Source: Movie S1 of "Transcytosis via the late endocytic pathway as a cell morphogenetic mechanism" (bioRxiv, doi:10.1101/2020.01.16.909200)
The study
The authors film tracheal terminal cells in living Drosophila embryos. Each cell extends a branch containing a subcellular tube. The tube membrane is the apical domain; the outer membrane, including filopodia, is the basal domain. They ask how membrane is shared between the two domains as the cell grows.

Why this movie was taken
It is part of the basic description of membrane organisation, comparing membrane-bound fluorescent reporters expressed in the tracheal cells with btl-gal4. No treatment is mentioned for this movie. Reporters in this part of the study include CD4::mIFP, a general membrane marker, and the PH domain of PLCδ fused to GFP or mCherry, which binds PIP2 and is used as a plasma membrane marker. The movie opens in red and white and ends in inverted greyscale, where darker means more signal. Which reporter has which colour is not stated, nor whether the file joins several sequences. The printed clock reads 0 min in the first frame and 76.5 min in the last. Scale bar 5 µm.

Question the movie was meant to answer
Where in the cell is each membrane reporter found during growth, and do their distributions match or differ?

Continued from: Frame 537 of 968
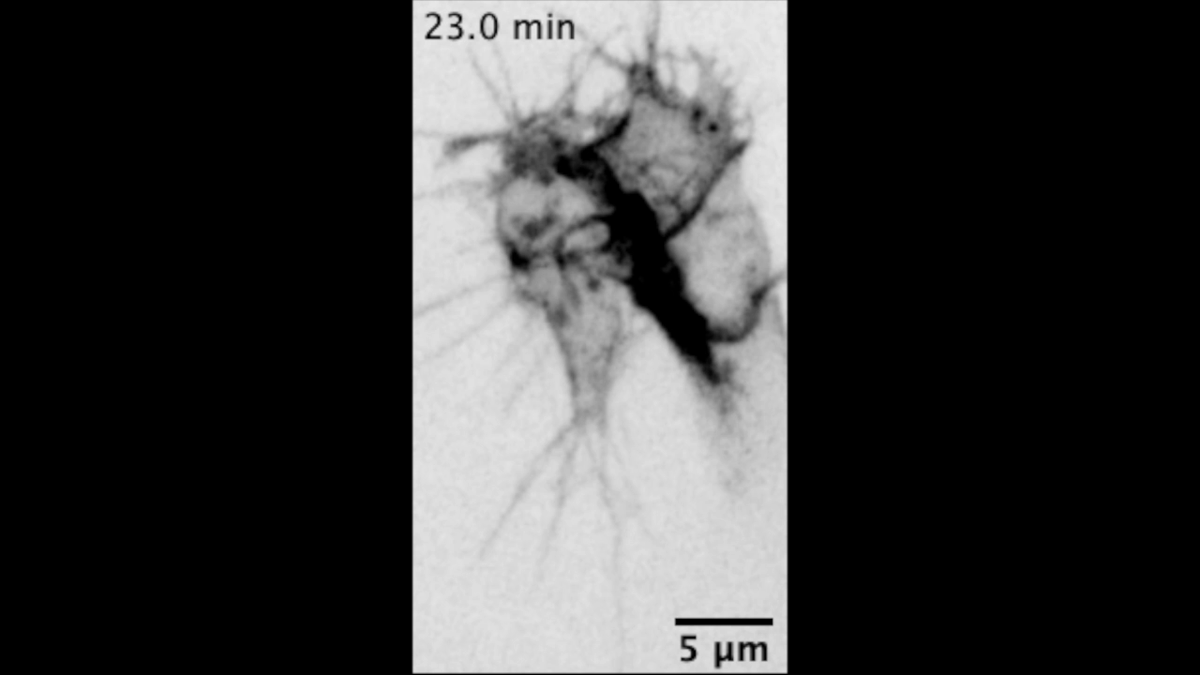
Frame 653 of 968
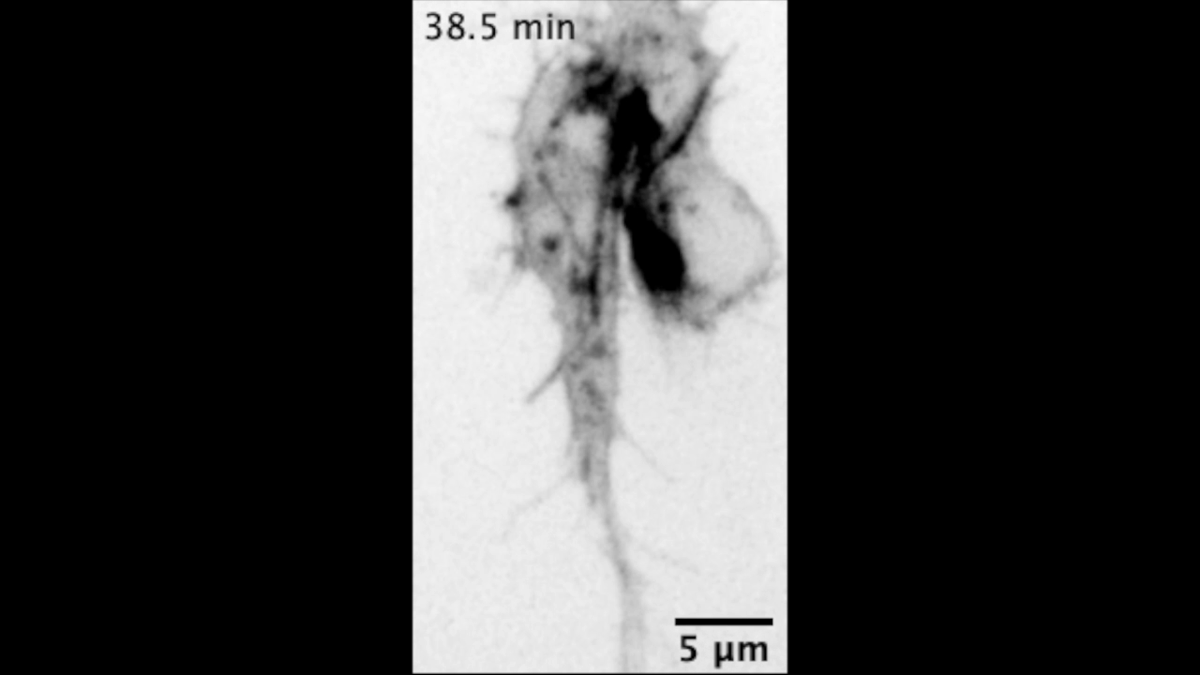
The terminal cell now lengthens its branch and, probably, begins sending a tube into it. The broad shaft's end advances only about 2–3 µm, unevenly, while the cell bodies shift the opposite way, which also draws the branch out. The tip repeatedly swaps a filopodial fan for a leading process; by 38.5 min one process at least 8 µm long dominates and leaves the field. Flank filopodia come and go throughout, with long ones near 32 and 34–36 min, so the cell still probes widely as the tip leads.

A strong Src::GFP track, partly paired, leaves the cell junction by 28.5 min and grows from about 5 to 8 µm along the branch axis. This fits new apical membrane extending from the existing lumen, ending well behind the basal tip. The earlier loop does not persist, so it was probably not a stable tube, though it could have been remodelled into this one. The junctional band narrows into two linked masses, one at the tip-cell junction and one within the stalk cell, perhaps as the lumen is stretched between cells.

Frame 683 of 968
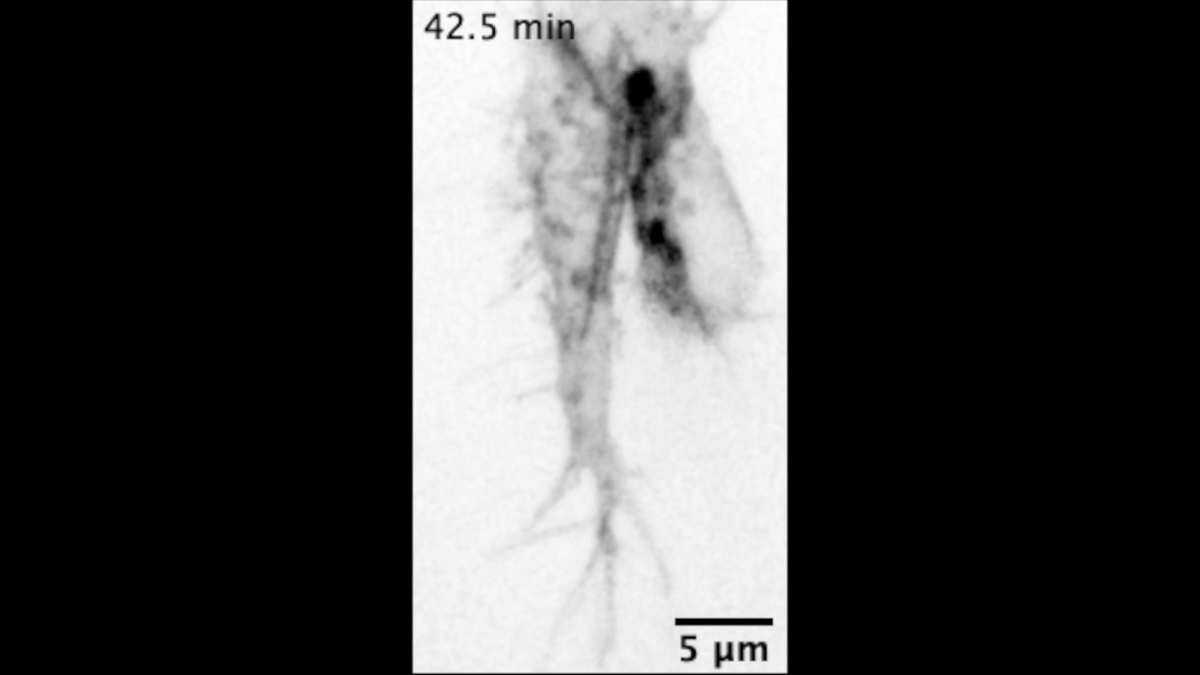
The terminal cell is now holding its tube inside the branch more than advancing its tip. From 39 min the Src::GFP track resolves into two near-parallel lines, and by 42.5 min they run about 11 µm from the cell junction to a tapered end. This strongly supports a subcellular tube continuous with existing apical membrane. Its end moves forward by less than 1 µm, so much of the apparent lengthening comes from clearer visibility.

The broad shaft does not advance. Its single leading process thins, and several filopodia splay around it by 42.5 min, probably renewed searching. Short filopodia also line the outer flank.

The adjoining cell, which lies behind the tip cells and is therefore probably a stalk cell and not the fusion cell, changes from rounded to elongated. The sharp dimming at 42.5 min, in a paler field, probably reflects imaging, but it reveals a compact junctional spot and a granular band inside this cell. The band follows the stalk's axis, so it probably includes apical membrane around the stalk lumen, with clustered membrane compartments making it granular.

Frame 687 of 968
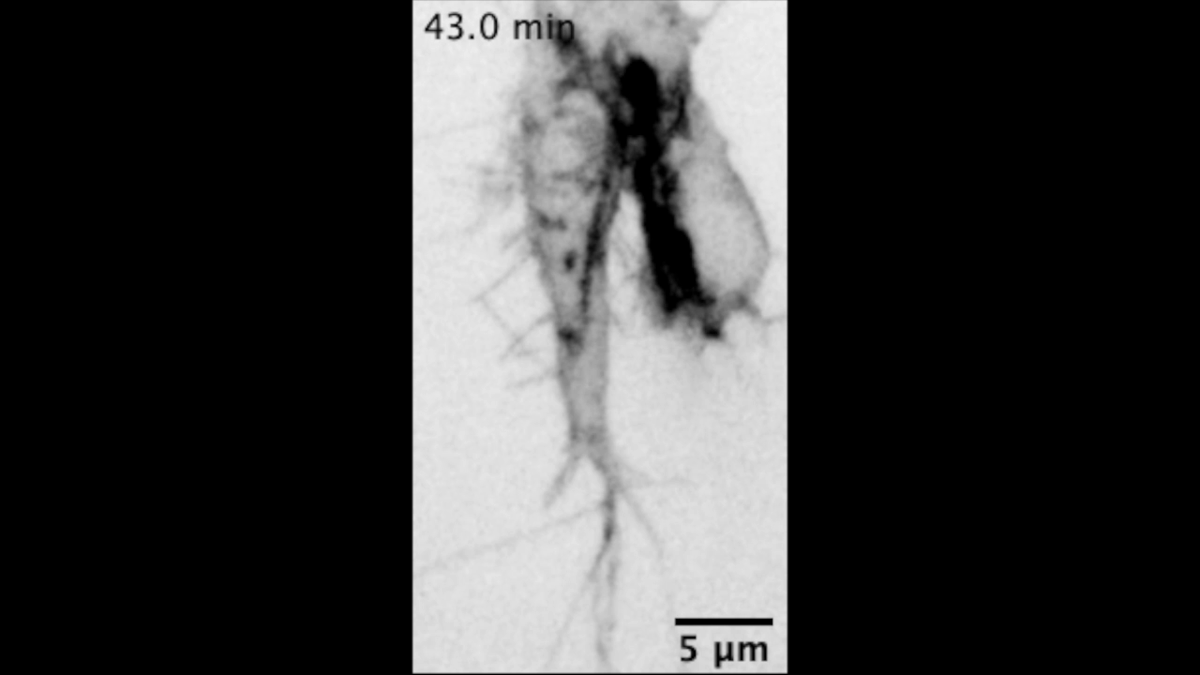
The terminal cell is holding its branch and tube through this half minute while continuing to probe. The broad shaft does not advance, but a thin filopodium now reaches roughly 10 µm sideways from the base of the leading process, and fine filopodia line the outer flank, some probably only easier to see now.

Src::GFP still marks the tube, although its two lines are less cleanly separated. Compact spots, one beside the tube and one about 1 µm from its fading end, recall the CD4::mIFP spots in the first cell. They may be endosomes or other trafficking compartments, but delivery to the tube is not shown.

The stalk cell's band darkens to saturation along about 13 µm, while the background also rises. So sudden a change more likely reflects imaging settings or sampled depth than new membrane. It hides the granular structure seen at 42.5 min, so how much is apical membrane and how much clustered compartments remains open. A small dense spot also marks the stalk cell's far end, where short filopodia extend.

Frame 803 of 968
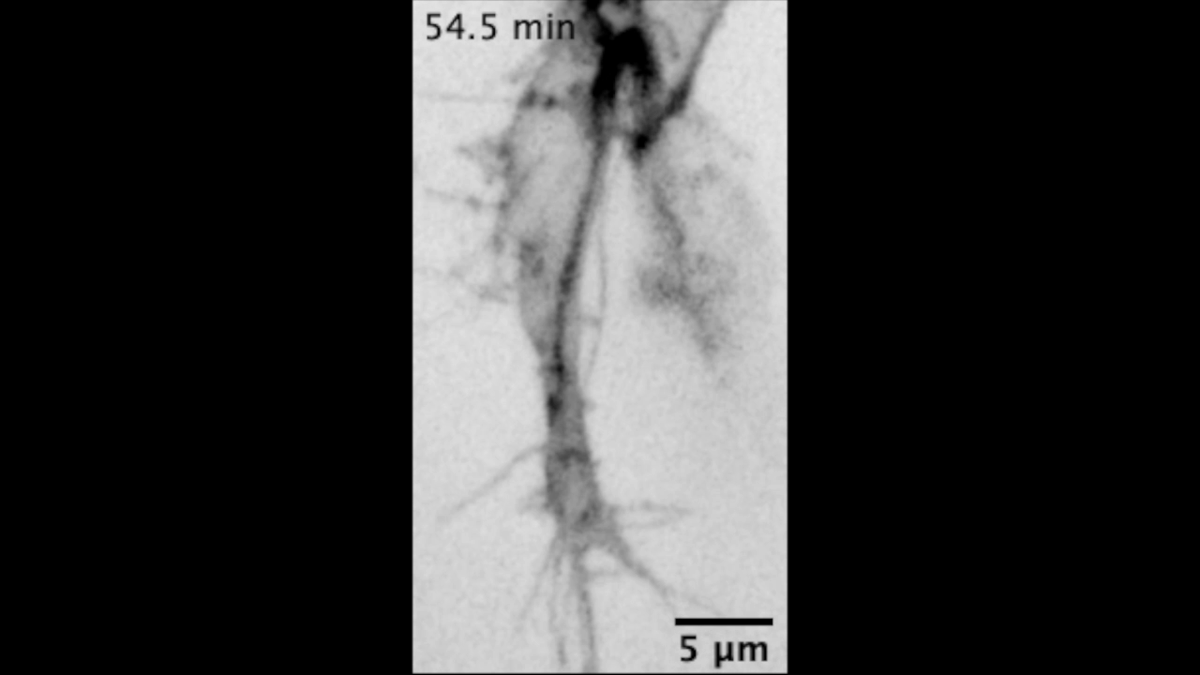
The terminal cell advances its branch first and its tube afterwards. Its leading process thickens into broad shaft between 45.5 and 50.5 min, carrying the shaft's end about 3 µm forward while the tube's visible end stays put, so the gap between them widens from about 6–7 to 9 µm. The tube then follows, gaining about 4 µm by 53.5 min as the shaft adds only 1–2 µm, and the gap is back to about 6 µm. Basal outgrowth can therefore lead, with apical extension catching up in a step, which probably requires separate membrane supply to the two; a faint tube end or focus could exaggerate the delay.

Src::GFP clearly marks the tube, basal surface and filopodia. At 54 min the authors mark two points that lie beside compact Src::GFP spots in the distal branch, near and ahead of the tube's end, as their marks did for CD4::mIFP in the first cell. These spots are modest, about 1.5 times their surroundings, and could be trafficking compartments, but delivery is not seen. A fine process persists beside the shaft from 50.5 min, with its origin unclear, while flank projections curl and change.

The stalk cell fades and blurs abruptly by 50.5 min, probably leaving the sampled depth, so its dimming cannot be read as reporter loss.

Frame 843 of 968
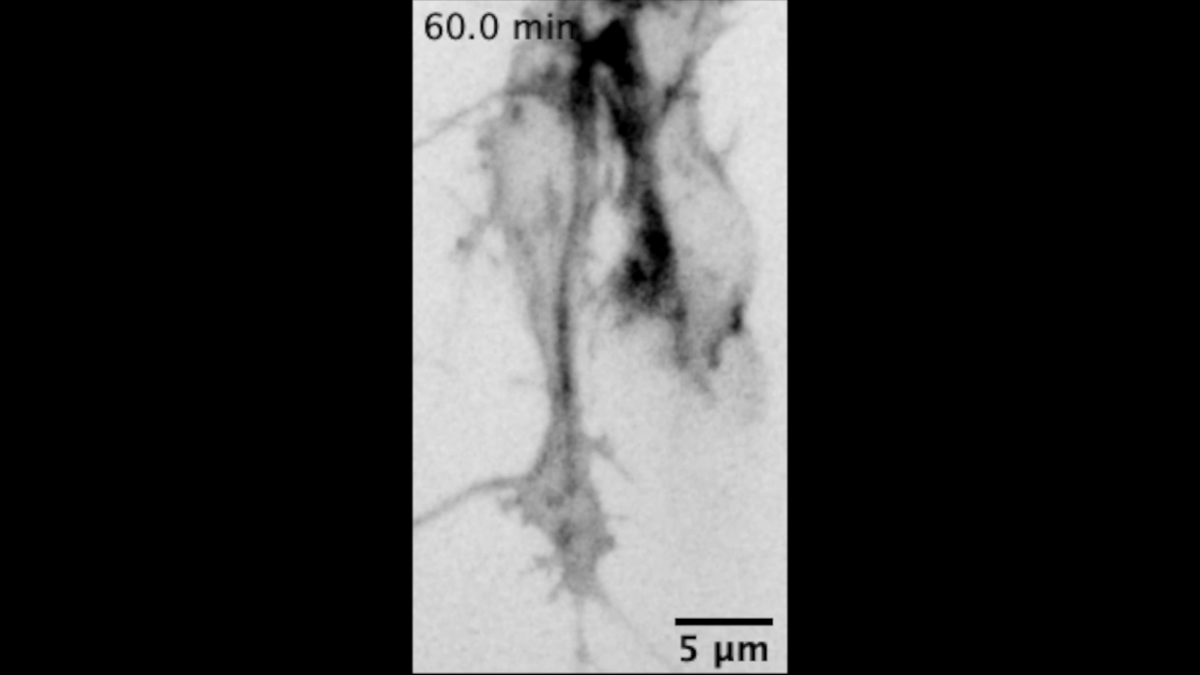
The terminal cell advances its tip, then reshapes it into a broad, growth-cone-like end while the tube lags. The shaft's end gains about 3 µm, mostly by 56.5 min. Long forward filopodia then give way to shorter, sideways ones, and by 60 min the tip is about 5 µm wide beyond a narrow neck. One thick side process now leaves the field; it could seed a side branch, but no tube enters it.

The tube's strongly labelled part barely advances, so the gap to the tip widens again to about 9 µm. Fainter lines continue toward the tip, perhaps thinner or less labelled tube, so its true end is uncertain. Src::GFP spots lie ahead of this part, consistent with trafficking compartments, but I cannot follow them into the tube. The fine process beside the shaft becomes too faint to follow.

The stalk cell's outline and strong band return together by 58 min, supporting a change in sampled depth behind its earlier fading. By 60 min the band is patchier and its granular fringe persists, favouring clustered membranes around the stalk lumen over a simple lumen.

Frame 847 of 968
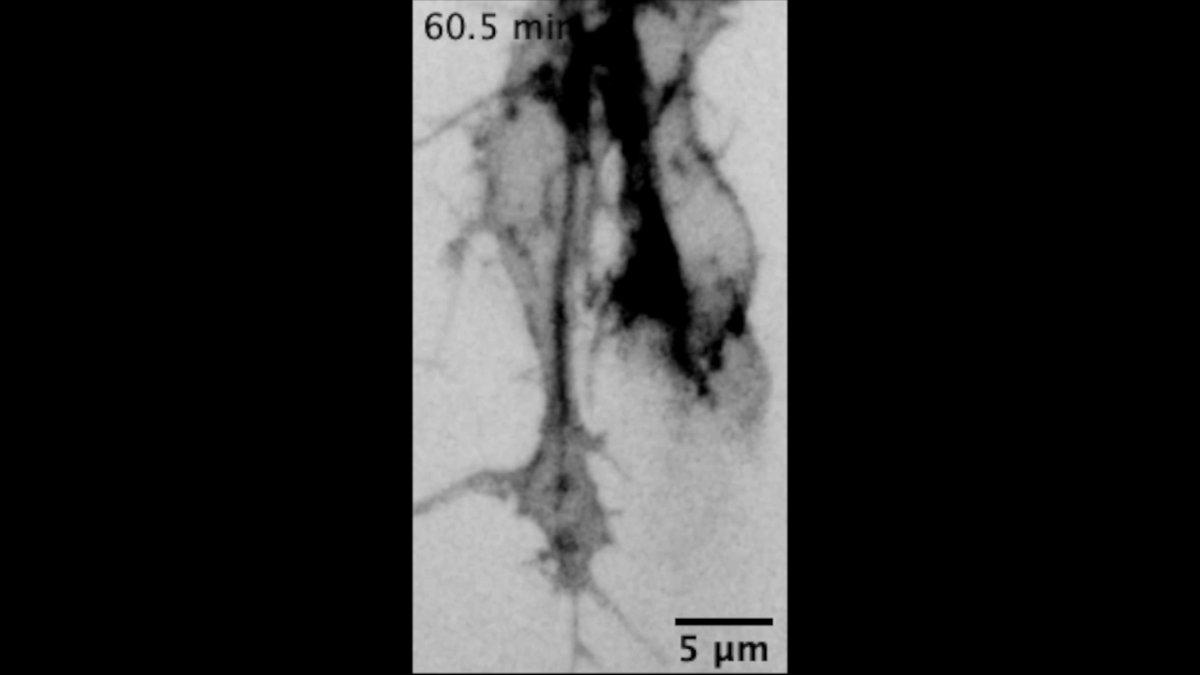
The terminal cell holds its branch, tube and broad growth tip through this half minute, with the thick side process and forward filopodia still extended. Src::GFP intensifies abruptly while the background also rises, as at 15.5, 23 and 43 min. This recurring jump probably reflects imaging settings, perhaps adjusted to offset bleaching, so it gives no evidence of new membrane or reporter.

The strongly labelled tube still ends near the neck, but two compact spots about 3 µm apart now stand out in the tip. The nearer lies about 3 µm ahead of the strong tube, near the end of a faint line. They may be endosomes or other trafficking compartments, though the nearer could be part of a thin tube end.

A fine process is easier to see beside the shaft again, so it had not withdrawn. The stalk cell's band saturates, hiding its granular structure, while a faint rounded lobe beyond its far end becomes clearer.

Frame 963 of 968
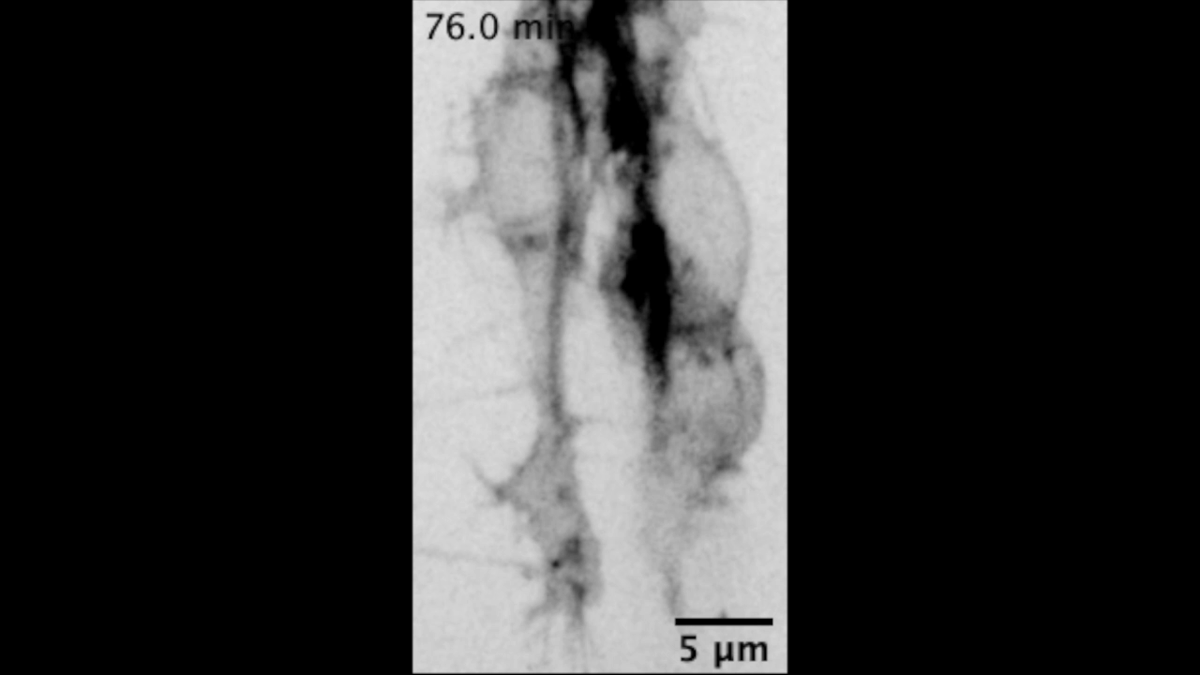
The terminal cell is remodelling its growth tip more than lengthening its branch. The thick side process thins by 65.5 min and shortens to a small point by 76 min, so it has not become a side branch. Filopodia concentrate at the narrowing front, splaying widely from 68 min, but the broad tip gains only about 1 µm. The tube remains traceable to the neck, about 9–10 µm short of the tip, with no clear advance. Its two lines blur and fade, so a thin or poorly focused extension could be missed. Src::GFP spots recur in the tip and cluster there by 76 min, possibly as trafficking compartments.

The stalk cell's granular fringe gives way to spots and then a thin boundary, beyond which the faint lobe becomes a distinct, rounded profile. It lies on the stalk side, away from where the fusion cell sits, so it is probably the next stalk cell coming into the sampled depth and not a fusion partner. The dense band tapers along this lobe, as a lumen shared by successive stalk cells would, and a faint process extends beyond it from about 73.5 min, its origin unclear.

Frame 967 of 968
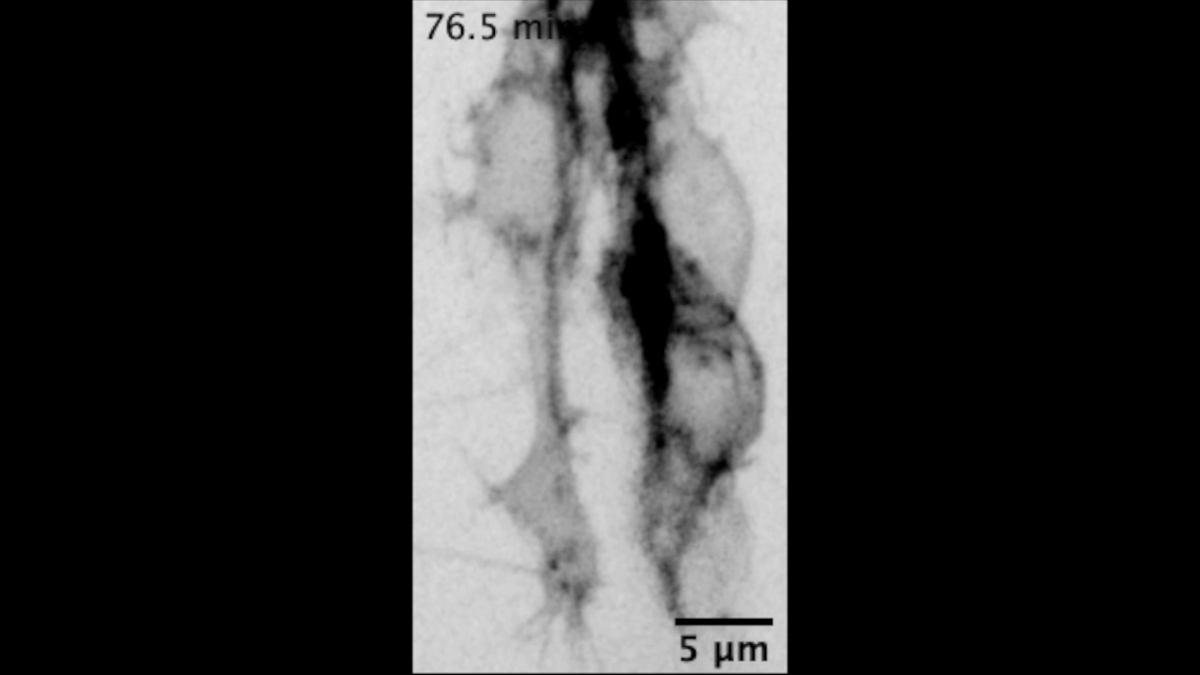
The terminal cell ends the record holding its branch and still probing: the broad tip does not advance, filopodia splay from its front, and the tube remains traceable only to the neck. A compact Src::GFP spot persists in the tip, probably a trafficking compartment, with no delivery to the tube seen.

The adjoining group becomes much clearer without a comparable rise in background, as it also did briefly at 74.5 and 75.5 min, so sampled depth probably changed more than the cells did. The rounded lobe now has curved, partly doubled boundaries with the stalk cell and a dense corner at its far end, supporting separate cells in contact along the stalk. The process I called of unclear origin now joins a patchy, tapering region about 10 µm long beyond the dense band, perhaps the continuing stalk. Another pale profile lies beside it, perhaps a further cell.

Across this sequence, Src::GFP marks tube, basal surface and filopodia, as both reporters of the first pair did, and internal spots, as CD4::mIFP did but PH::GFP did not ahead of the tube. Differences in enrichment between tube and basal membrane remain unresolved for Src::GFP because the signal saturates and imaging conditions shift.

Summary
A tracheal terminal cell grows two surfaces together: a basal membrane that probes with filopodia and an apical tube inside its cytoplasm. From other work, FGF signalling guides outgrowth, and membrane trafficking supplies both surfaces.

Two cells were filmed. The first, with PH::GFP and CD4::mIFP, began short and broad. By 19 min it carried a tube of about 13 µm, and by 57 min the tube was at least 20 µm long and ended 3–4 µm from the growth tip. By 60 min the tip had forked.

The second, with Src::GFP, put out a new branch from its rear-facing flank at 18.5–22.5 min. A track from the cell junction appeared by 28.5 min and resolved into a tube of about 11 µm by 42.5 min. The branch advanced about 3 µm at 45.5–50.5 min while the tube's end held; the tube then caught up by about 4 µm before 54 min. The tip advanced again and broadened by 60 min while the tube lagged, ending about 9–10 µm behind at 76 min. A thick side process shrank without receiving a visible tube. The adjoining cells with the dense band are probably stalk cells.

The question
The movie largely answers this. All three reporters mark the tube, basal membrane and filopodia. For the first pair, frames 61 and 179 show shared basal labelling, and frames 179 and 293 show the tube. For Src::GFP, frames 363 and 537 show basal membrane and filopodia, while frames 683 and 803 show the tube.

They differ inside the cell. Spots ahead of the first cell's tube, marked by the authors at 10 and 18 min, hold 3–4 times more CD4::mIFP than their surroundings from 14 min, but PH::GFP is no higher there than around them. Src::GFP also marks spots near and ahead of the tube, more weakly, including at the points marked at 54 min. So CD4::mIFP, and probably Src::GFP, report an internal membrane pool that PH::GFP misses.

Between tube and basal membrane, CD4::mIFP leaned further toward the tube than PH::GFP until about 32 min; later their ratios were similar. Focus could contribute. For Src::GFP, enrichment is unresolved because of saturation, stacked membranes and repeated steps in imaging settings, and it was filmed in a different cell.

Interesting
1. Compact spots recur near or ahead of the tube's end in both cells (10–29 min in the first; 43, 54, 60.5 and 76 min in the second). Their lack of PH::GFP argues against plasma membrane, and in the authors' companion Movie S2 some CD4::mIFP spots ahead of the tube also carry Par3::YFP. They may be endosomes exchanging apical material. Recurrence is fairly certain, their role a guess. Rab5, Rab7 or Rab11 markers with fast volumetric tracking, then acute block of trafficking, would test this.

2. Tip and tube advance in separate steps. The gap closed in the first cell; in the second it widened, closed at 51–54 min, then widened again. Apical growth may have its own limit, such as membrane supply or cytoskeletal guidance. Confidence is moderate, because faint tube ends could be missed. An apical marker with a basal one, measured in many cells, would test it.

3. The second cell's side process withdrew without a visible tube (60–76 min). Tube entry might stabilise branches, or both might depend on FGF or adhesion. Confidence in the withdrawal is fairly high, but in the link it is low. Tracking many side processes, then locally blocking tube entry, would test causality.

